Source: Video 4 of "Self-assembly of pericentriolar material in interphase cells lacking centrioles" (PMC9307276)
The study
The authors remove centrioles from human RPE1 cells with the PLK4 inhibitor centrinone B and study how pericentriolar material and microtubules are organised in interphase, including the part played by microtubules that are not anchored at pericentriolar material.

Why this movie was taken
To follow stabilised microtubule minus ends over time in a living cell. The cell is an AKAP450 knockout treated with centrinone B ("CentB"). AKAP450 is a Golgi adaptor that normally tethers CAMSAP2-bound minus ends to Golgi membranes. The cell transiently expresses mCherry-CAMSAP2 (bright signal on grey), which marks stabilised microtubule minus ends; nothing else is labelled. Single panel. Scale bar 5 µm. Timing is uncertain: the caption gives 15 h at 1 min intervals with an hr:min clock, but the printed clock runs from 00:00 to 46:42 over about 468 distinct frames, which does not fit; it may be min:s at about 6 s per frame.

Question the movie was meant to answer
Where is CAMSAP2 in this cell, and how, if at all, does its distribution change over time?

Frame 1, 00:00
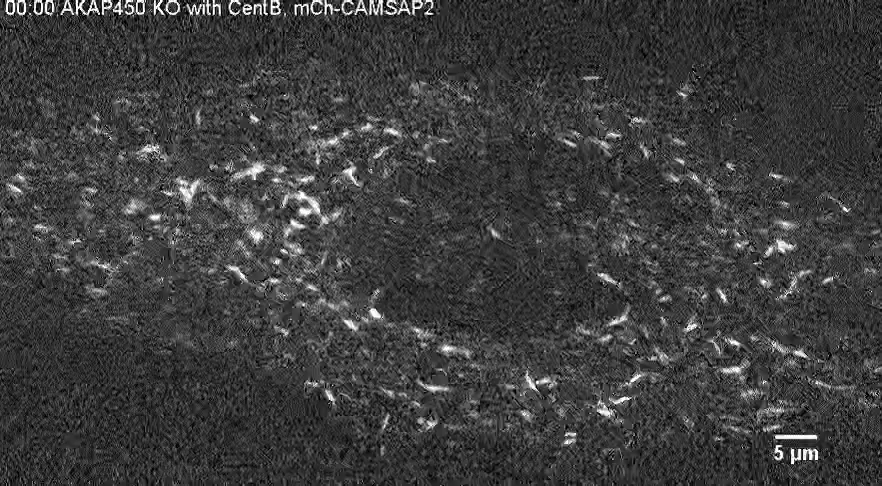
This RPE1 cell has lost both major organisers of its interphase microtubules. Normally, centrioles recruit pericentriolar material, whose γ-tubulin complexes nucleate microtubules and hold their minus ends, while AKAP450 at the Golgi supports nucleation and tethers CAMSAP2-bound minus ends. CAMSAP2 binds free minus ends and stays on the lattice laid down as they grow slowly, leaving short decorated stretches that resist depolymerisation and can seed new plus-end growth. With centrioles removed by centrinone B and the Golgi tether knocked out, the experiment asks where these stabilised ends go: whether they stay dispersed, or are gathered by motors such as dynein, perhaps around remaining pericentriolar material, which is not labelled here.

At the start the minus ends are widely scattered but not evenly. CAMSAP2 marks many separate stretches, mostly about 1–3 µm long and variously oriented, throughout the cytoplasm around the dark oval that is probably the nucleus, with only a few over it. On one side of the nucleus the stretches are denser and brighter, some touching in curved or branched groups, as the close-up shows. That could be an early or loose gathering point, or simply thicker cytoplasm beside the nucleus; one frame cannot separate these, and there is no single compact focus yet.

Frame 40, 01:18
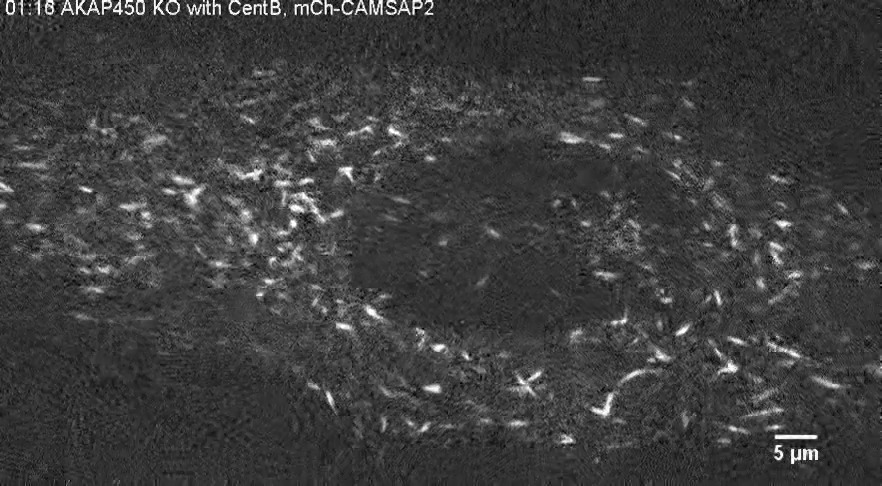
The stabilised minus ends are mostly staying where they are, with local rearrangement and no net gathering yet. Many CAMSAP2 stretches can be followed throughout, including the branched group in the denser cytoplasm beside the nucleus and several at the nuclear edge. They shift or pivot by a micrometre or so, suggesting that the microtubules are jostled or held by neighbours rather than hauled steadily inward. Such persistence fits a clock in min:s better than hr:min. Next to the nucleus, the curved group breaks into a changing set of shorter pieces without becoming more compact. Over the nuclear region, on the side away from the dense cytoplasm, small faint pieces form a loose group about 6–7 µm across, presumably on microtubules lying against the upper or lower nuclear surface.

Below the nucleus, three or four separate stretches line up within the first minute into one curved, hooked structure about 10 µm long, which then persists. Minus-end growth could have lengthened the decorated lattice, but it would have to be fast; sliding together or movement into focus is more likely. The one-sided enrichment is therefore stable so far, but whether it is a true gathering point remains open.

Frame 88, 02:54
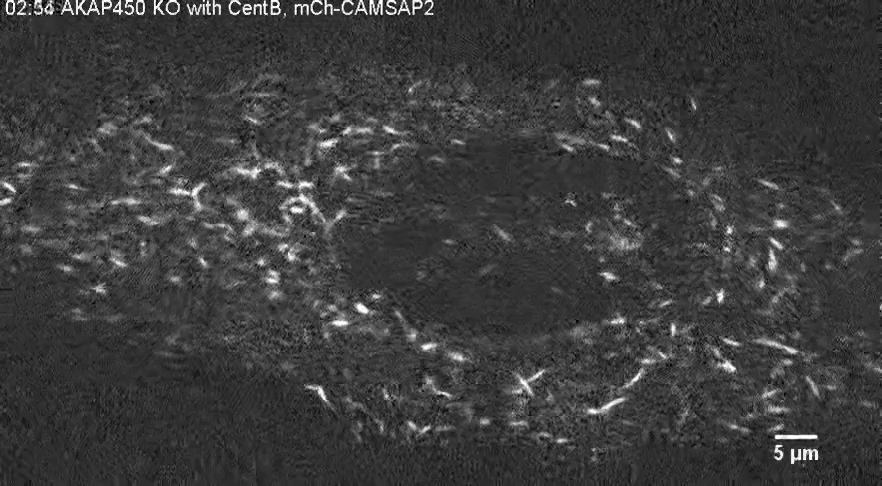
The stabilised minus ends are still dispersed, but in the dense cytoplasm beside the nucleus some are joining into small local assemblies. CAMSAP2 stretches there settle into a ring-like arrangement roughly 3–5 µm across, linked to a strand that reaches the nuclear edge, and it stays in place while neighbouring stretches shift. Crosslinkers or dynein could be holding these minus ends together, perhaps around unlabelled pericentriolar material. Chance overlap or bending around an organelle would look similar, and the surrounding stretches are not visibly converging on it. Farther out, a compact patch resolves into a Y shape, so contacts between stretches also form away from the nucleus. The loose group of short pieces over the far part of the nucleus also persists, so the enrichment beside the nucleus is not the only place where ends lie close together.

Below the nucleus, the hooked structure lasts most of the interval, then separates into two straighter pieces, while the nearby crossed pair persists. That favours two aligned microtubules over one continuous decorated lattice, although part of it may have left focus. Such contacts are therefore reversible, and no cell-wide gathering is evident yet.

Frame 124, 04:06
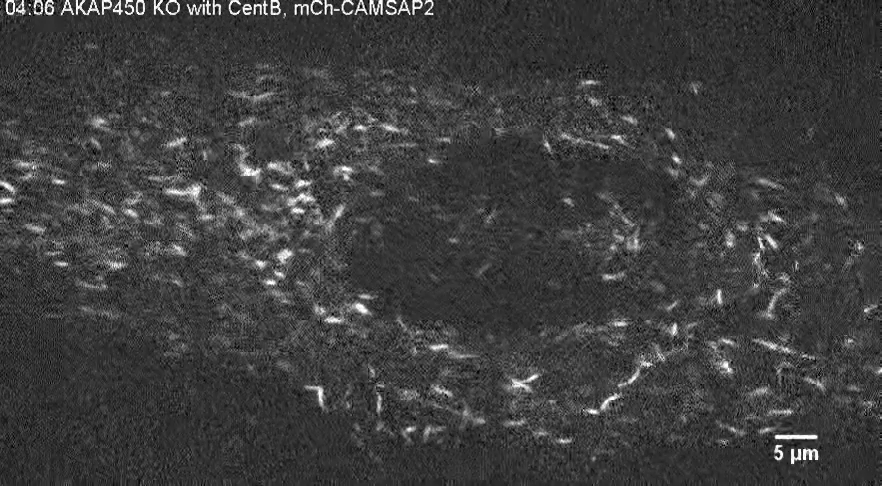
The stabilised minus ends are still dispersed, but some are linking end to end into long strands rather than collecting at one focus. Below the nucleus, the two pieces that had separated line up again and extend toward neighbouring stretches, forming a kinked, nearly continuous strand of roughly 13 µm. Its uneven brightness and rapid rejoining suggest several decorated ends on aligned or bundled microtubules, because slow minus-end growth would be unlikely to lay down that much lattice in about a minute if the clock is min:s. Movement into focus could contribute. On the far side of the nucleus, stretches similarly align into a broken chain.

In the denser cytoplasm, the ring loses its outline and becomes a cluster of short pieces in the same place, so it was a changeable arrangement, not a fixed structure. The nearby Y-shaped contact persists. Neither draws in its surroundings, giving no sign yet of sustained, cell-wide transport toward a centre.

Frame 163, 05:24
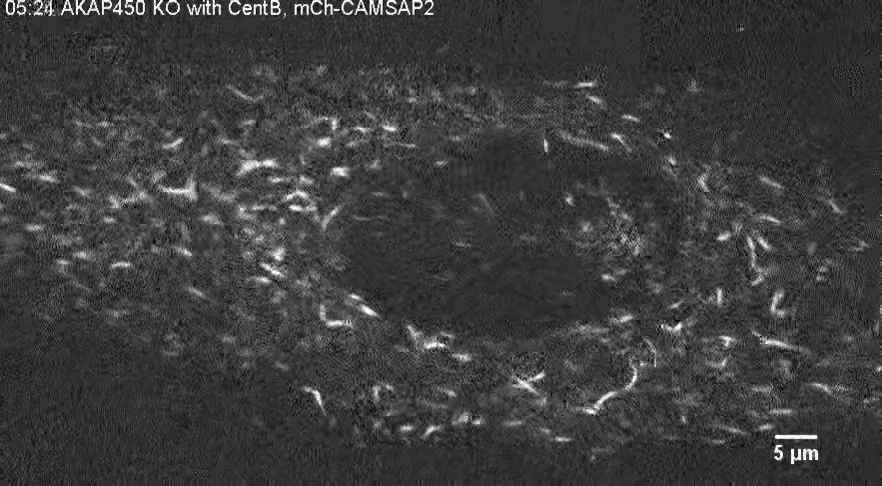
The stabilised minus ends are still not being gathered; the network keeps exchanging local partners within a nearly fixed scattered layout. In the dense cytoplasm beside the nucleus, an L-shaped CAMSAP2 group gradually loses its upright arm while its base lines up with a neighbouring stretch, making one strand about 4 µm long. The T- or Y-shaped contact farther out and the crossed pair below the nucleus persist, so some contacts outlast others, perhaps because they are crosslinked or simply trapped by surrounding microtubules.

The long strand below the nucleus survives most of the interval, then ends as a shorter bright curve of about 7 µm, with a fainter hook turning toward the nucleus. Motor forces or a buckling microtubule could bend it this way, while the rest separates or leaves focus. Its lower end barely moves, which argues against the whole strand being hauled inward. The cluster beside the nucleus stays loose, so its enrichment is still not a compact centre.

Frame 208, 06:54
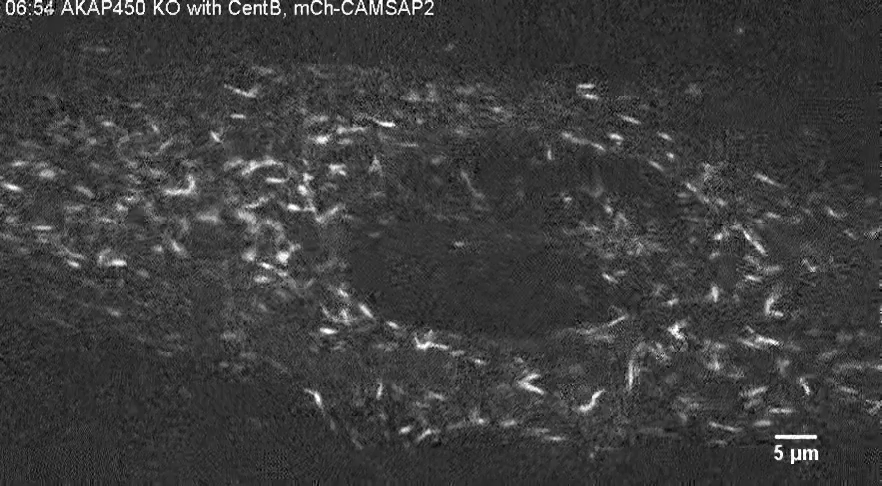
The minus ends still keep their scattered layout while the contacts between them turn over, with no net inward movement. Below the nucleus, the long curve comes apart. Its lower end stays put as a hook of about 3 µm, while a separate upright strand lies nearer the nucleus, so this again looks like several decorated microtubules aligning temporarily. The nearby crossed pair closes into a V, as expected if two stretches pivot around a shared contact.

The bent contact farther out in the dense cytoplasm barely moves and rounds into a smooth hook. Crosslinked ends could do this, but so could one bent decorated microtubule, so calling it a junction was too firm.

Closer to the nucleus, short stretches line up into a chain reaching the V-shaped strand at the nuclear edge, and others reform a loose loop about 4 µm across. This cytoplasm repeatedly assembles such arrangements, perhaps through motors or crosslinkers acting locally, but crowding alone could explain that, and the cluster is not compacting.

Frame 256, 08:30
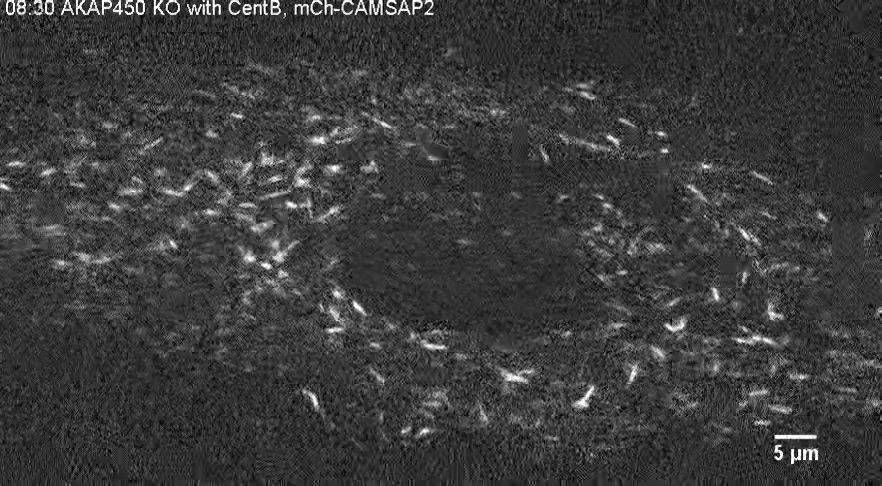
The minus ends keep their scattered layout, but those beside the nucleus are changing from a loop into a tighter local cluster. The CAMSAP2 loop loses its outline within the first minute. Short stretches then persist at its lower, nucleus-facing part, and by the end several point toward a common spot in a rough star a few micrometres across. Dynein or crosslinkers could converge minus ends this way, perhaps on unlabelled pericentriolar material. However, neighbouring stretches are not visibly streaming in, and earlier arrangements here dissolved, so this is only a candidate focus.

Farther out, the smooth hook opens into a flatter curve and then lines up with a neighbour into a wavy strand. Its intact bending favours one flexible decorated microtubule or a tight bundle over a fixed junction. Below the nucleus, the V opens into a cross and then narrows again while staying in place, consistent with two stretches pivoting about a lasting contact. These peripheral ends still show no sustained inward transport.

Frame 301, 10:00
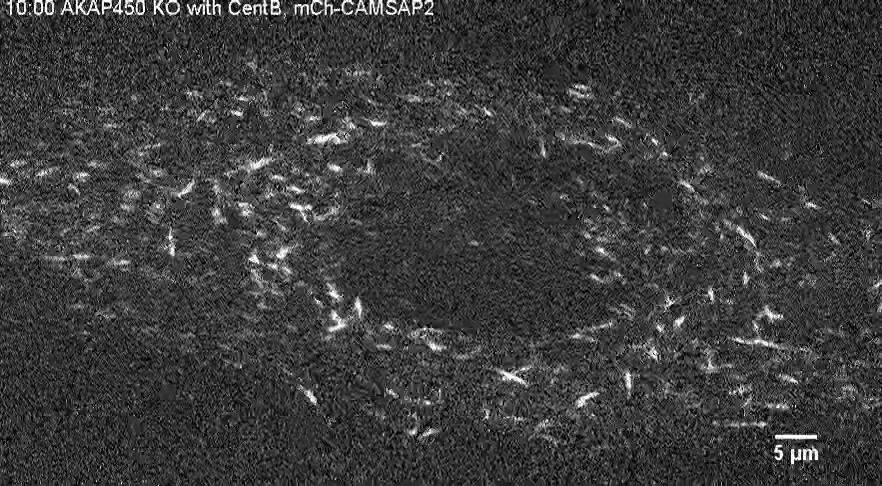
The candidate focus beside the nucleus lasts through this interval but neither tightens nor recruits visibly. Its two brightest CAMSAP2 groups stay roughly 3–4 µm apart, while the short pieces between and below them keep changing angle, so the star shape ends looser. A shared anchor, perhaps unlabelled pericentriolar material, could hold these minus ends in place, but two neighbouring groups trapped in crowded cytoplasm would look much the same.

Just above it, short stretches align within about half a minute into a strand at least 5 µm long, which persists. The wavy strand beside it separates into a curved piece and a steeper one, and a stretch farther out swings upright. These minus ends therefore pivot and slide locally, probably under motor forces or microtubule bending, without travelling toward the candidate.

At the nucleus's lower edge, separate stretches join into a branched, angular contact, while the crossed pair below the nucleus persists. Small assemblies thus form at several sites, which weakens the case for one dominant centre so far.

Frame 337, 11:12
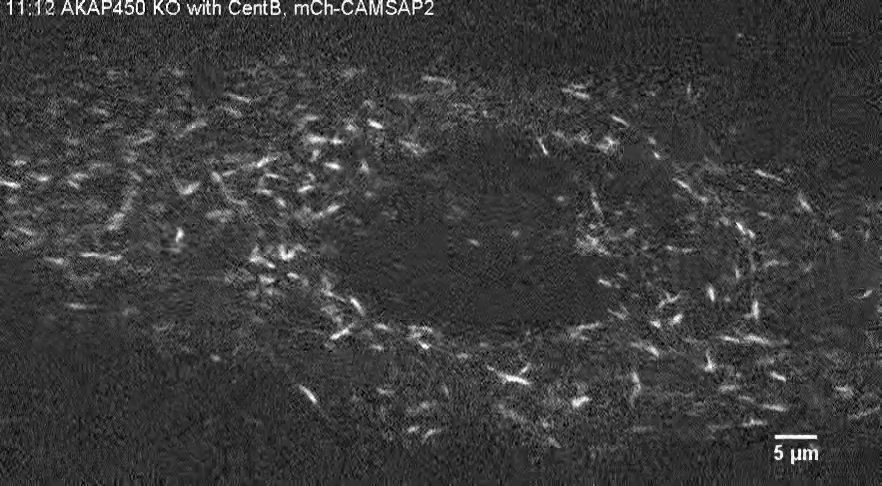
The stabilised minus ends keep remodelling locally without moving inward, and the candidate focus beside the nucleus holds its place without growing. Its two brightest CAMSAP2 groups remain about 3 µm apart, with short pieces below them changing angle. That persistence fits a shared anchor better than chance crossing, but they are not merging and the neighbours are not approaching.

Just above, the long strand meets a steeper stretch in an angular contact that lasts about a minute, while the lower arm lengthens into an arc. Farther out, faint pieces align into a curved strand of roughly 6 µm. Sliding, bending or entry into focus could explain both.

At the nucleus's lower edge, by contrast, the branched contact soon opens, leaving mainly a single oblique stretch, whereas the crossed pair below the nucleus persists. The loose group over the far part of the nucleus, present since the start, tightens somewhat and gains an upright strand above it. It lies well inside the nuclear outline, so these minus ends are probably on microtubules pressed against the nuclear surface. Local clustering is therefore still not confined to one site.

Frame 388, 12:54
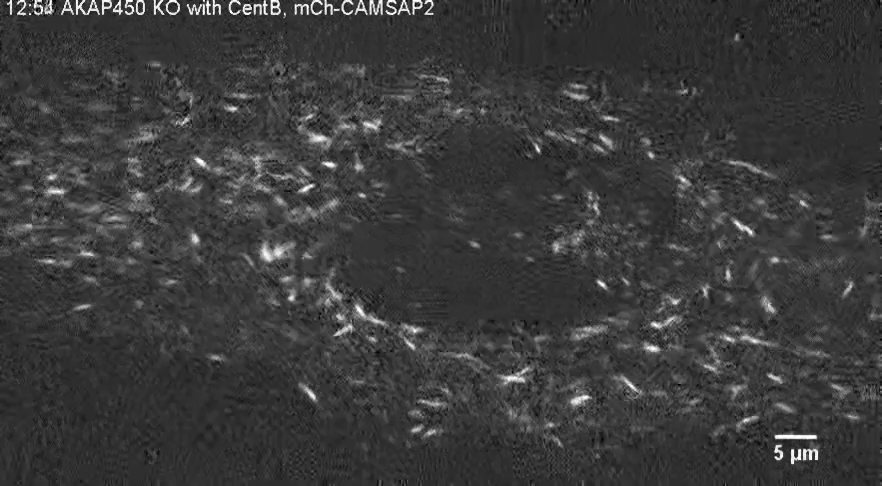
The candidate focus beside the nucleus now compacts for the first time. Its two brightest CAMSAP2 groups, about 3 µm apart at the start, become brush-like and close the gap over roughly the second half of the interval. They end as one bright patch about 3–4 µm across, with fewer bright pieces beneath. Dynein or crosslinkers could be pulling these minus ends together, perhaps on unlabelled pericentriolar material, which strengthens the case for a gathering point. Local folding, overlap or a focus change could also do this, and earlier arrangements here dissolved, so it has yet to prove lasting.

The gathering remains local. The angular contact above loosens, the faint curved strand farther out breaks into spots, and the crossed pair and a lone oblique stretch below the nucleus barely move. At the nuclear edge nearest the focus, stretches align into a broken chain along the boundary, while the loose cluster on the opposite side shifts about 3 µm over the nuclear region without compacting.

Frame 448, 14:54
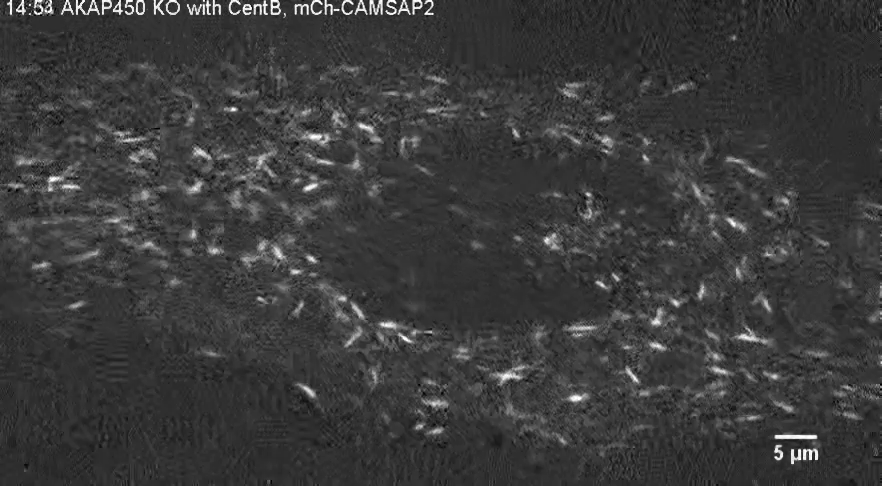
The one compact focus beside the nucleus comes apart, so the gathering reported at 12:54 was reversible. Its CAMSAP2 patch stays bright at first, but by about halfway it has resolved into two or three short, roughly parallel pieces about 1–2 µm apart, and it ends as a dimmer, looser group in the same place. If dynein or crosslinkers drew these minus ends together, they did not lock them there. The same position still holds a few ends, which allows for a weak anchor, but a stable organising centre now looks less likely. Part of the group may also have tilted out of focus, though neighbouring stretches stay sharp.

Farther above it, short stretches cross in a small star that changes its arms but persists. At the nuclear edge, the chain rearranges into oblique strands beside a hooked pair. The crossed pair below the nucleus and the cluster over the nuclear region remain in place. Minus ends therefore keep forming temporary local contacts within a dispersed layout.

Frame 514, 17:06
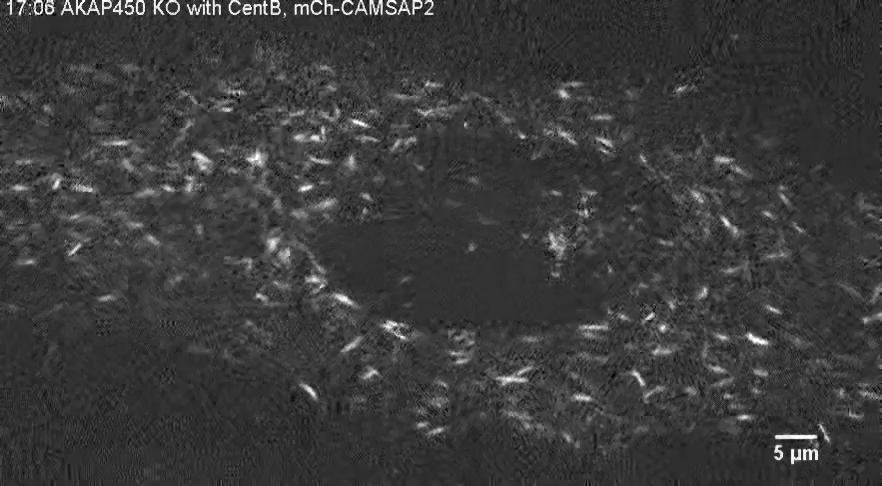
The minus ends are drawing together again, this time at several separate sites. Where the earlier focus beside the nucleus had loosened, its short CAMSAP2 pieces first spread into a row, then crowd back within the last half minute or so into a patch about 3 µm across. About 11 µm farther out, the small star gradually loses its arms and becomes a bright patch of roughly 2 µm. Over the nuclear region, the loose cluster also condenses into an upright patch as pieces beside it fade.

Recurrence at the same place revives the idea of a weak anchor or local pulling, perhaps by dynein on unlabelled pericentriolar material, so I dismissed that site too readily at 14:54. Stretches tilting end-on or overlapping could look similar. The patches are not approaching one another, and the crossed pair and lone stretch below the nucleus barely move, so any gathering forces still act over only a few micrometres.

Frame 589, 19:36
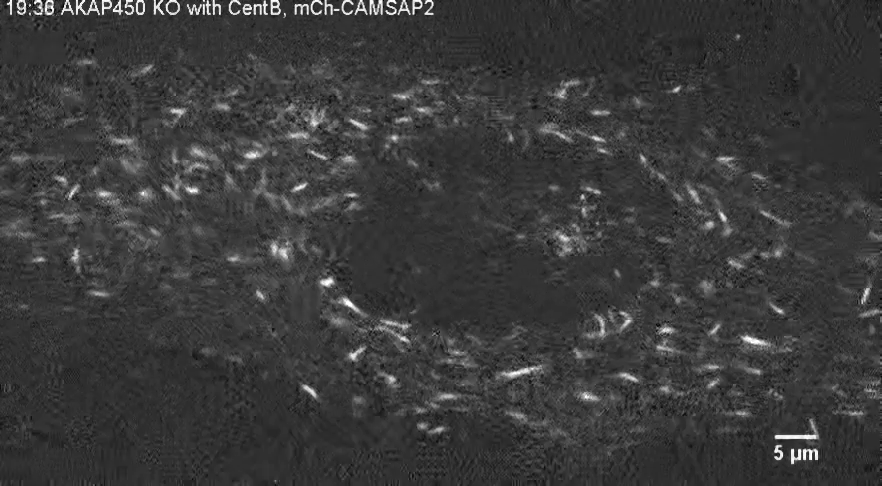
The compact patches at separate sites now diverge, so most of the recent gathering was temporary. Beside the nucleus, the recurrent CAMSAP2 patch stays in place throughout and ends as two or three short, upright pieces within about 3 µm. This longer survival favours a local anchor or crosslinking, perhaps at unlabelled pericentriolar material, but it recruits no visible stream of ends. By contrast, the patch about 11 µm farther out flattens into an elongated stretch within roughly the first minute, and the upright one over the nuclear region spreads into a loose cluster. A bushy group has also formed near the upper nuclear edge.

Elsewhere, the ends align rather than gather. Below the nucleus, the long-lived crossed pair closes into one straight strand about 5 µm long, consistent with pivoting or zippering; nearby, stretches form a chain along the nuclear edge, while two curved pieces appear farther along it. The lone stretch barely moves, and the scattered layout remains.

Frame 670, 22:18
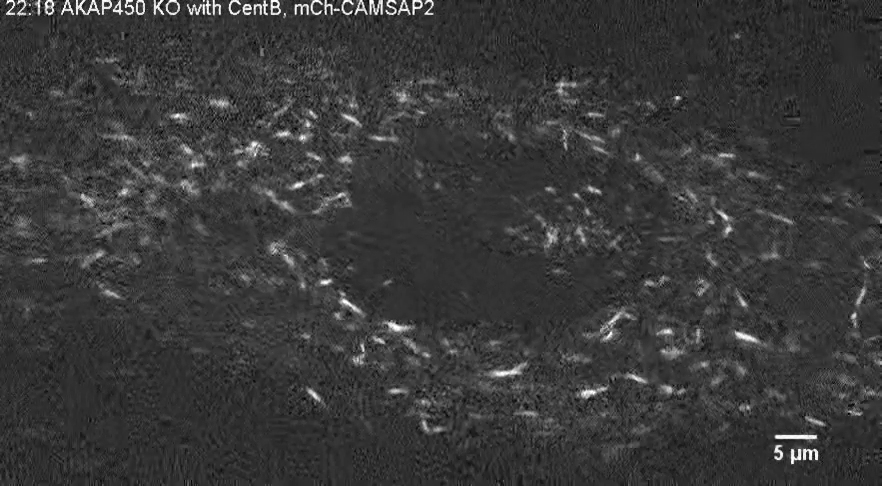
The minus ends still remodel in place, and the recurrent focus beside the nucleus now opens again. Its upright CAMSAP2 pieces separate within the first minute or so, then line up into an oblique, slightly bent strand about 3–4 µm long, pointing toward the nuclear edge. Continued occupation of the site fits a weak anchor, but the ends do not remain bundled into a focus. Local sliding or bending by motors could cause this, though overlap and tilting remain possible.

The dense cytoplasm around that site has meanwhile thinned. A fixed area about 15 µm square beside the nucleus held some 18 bright stretches in the first ten minutes, eight or nine at the start of this interval and about five now, while the number across the field hardly falls. A real gathering point would fill, not empty. Ends have probably shifted elsewhere in the cell, although some may have left focus.

Farther out, a bright stretch roughens into a small star without drawing in its neighbours, while the bushy group near the upper nuclear edge narrows into a curve and breaks into spots. Over the nuclear region, the loose cluster spreads to roughly 10 µm. Below the nucleus, two curved pieces converge into a fan, then an oblique strand, while the straight strand and lone stretch barely move.

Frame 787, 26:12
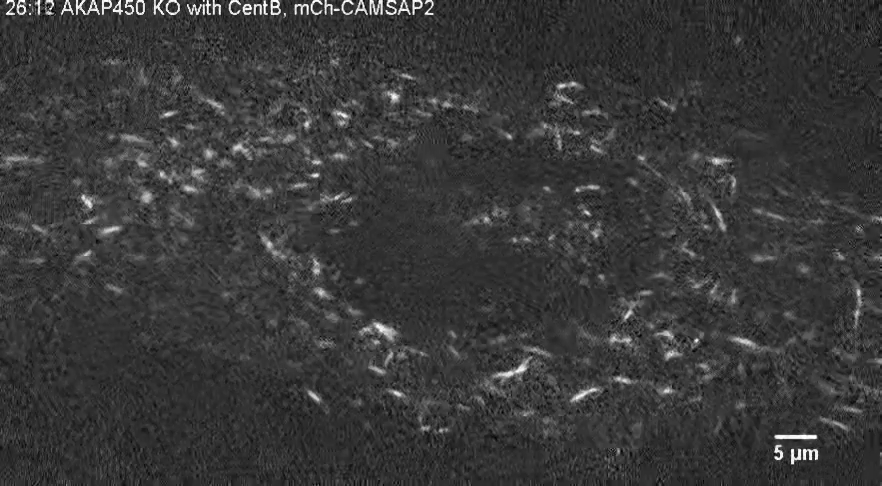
The stabilised minus ends beside the nucleus open out again and align along its edge, so the recurrent site still has not become a centre. Its CAMSAP2 strand first curls into a loose ring about 3 µm across, then straightens by about 24:54 into an oblique strand roughly 5 µm long. It forks or crosses briefly and ends as a dimmer bent piece in nearly the same place. A weak anchor could keep ends here while motor forces or bending rearrange them, but no neighbours stream in.

Below this site, a steep stretch appears and joins others in a broken chain along the nuclear boundary. The chain later breaks into spots, while its lower part thickens into a small patch. Over the nuclear region, the group does not simply thin. It stretches to about 15 µm, its front advancing roughly 8 µm toward the dense-cytoplasm side while several pieces behind stay put. Motor-driven sliding of microtubules along the nuclear surface could draw it out like this, though pieces entering and leaving focus may add to it. The strand below the nucleus bends slightly and the lone stretch barely moves, so these movements remain local.

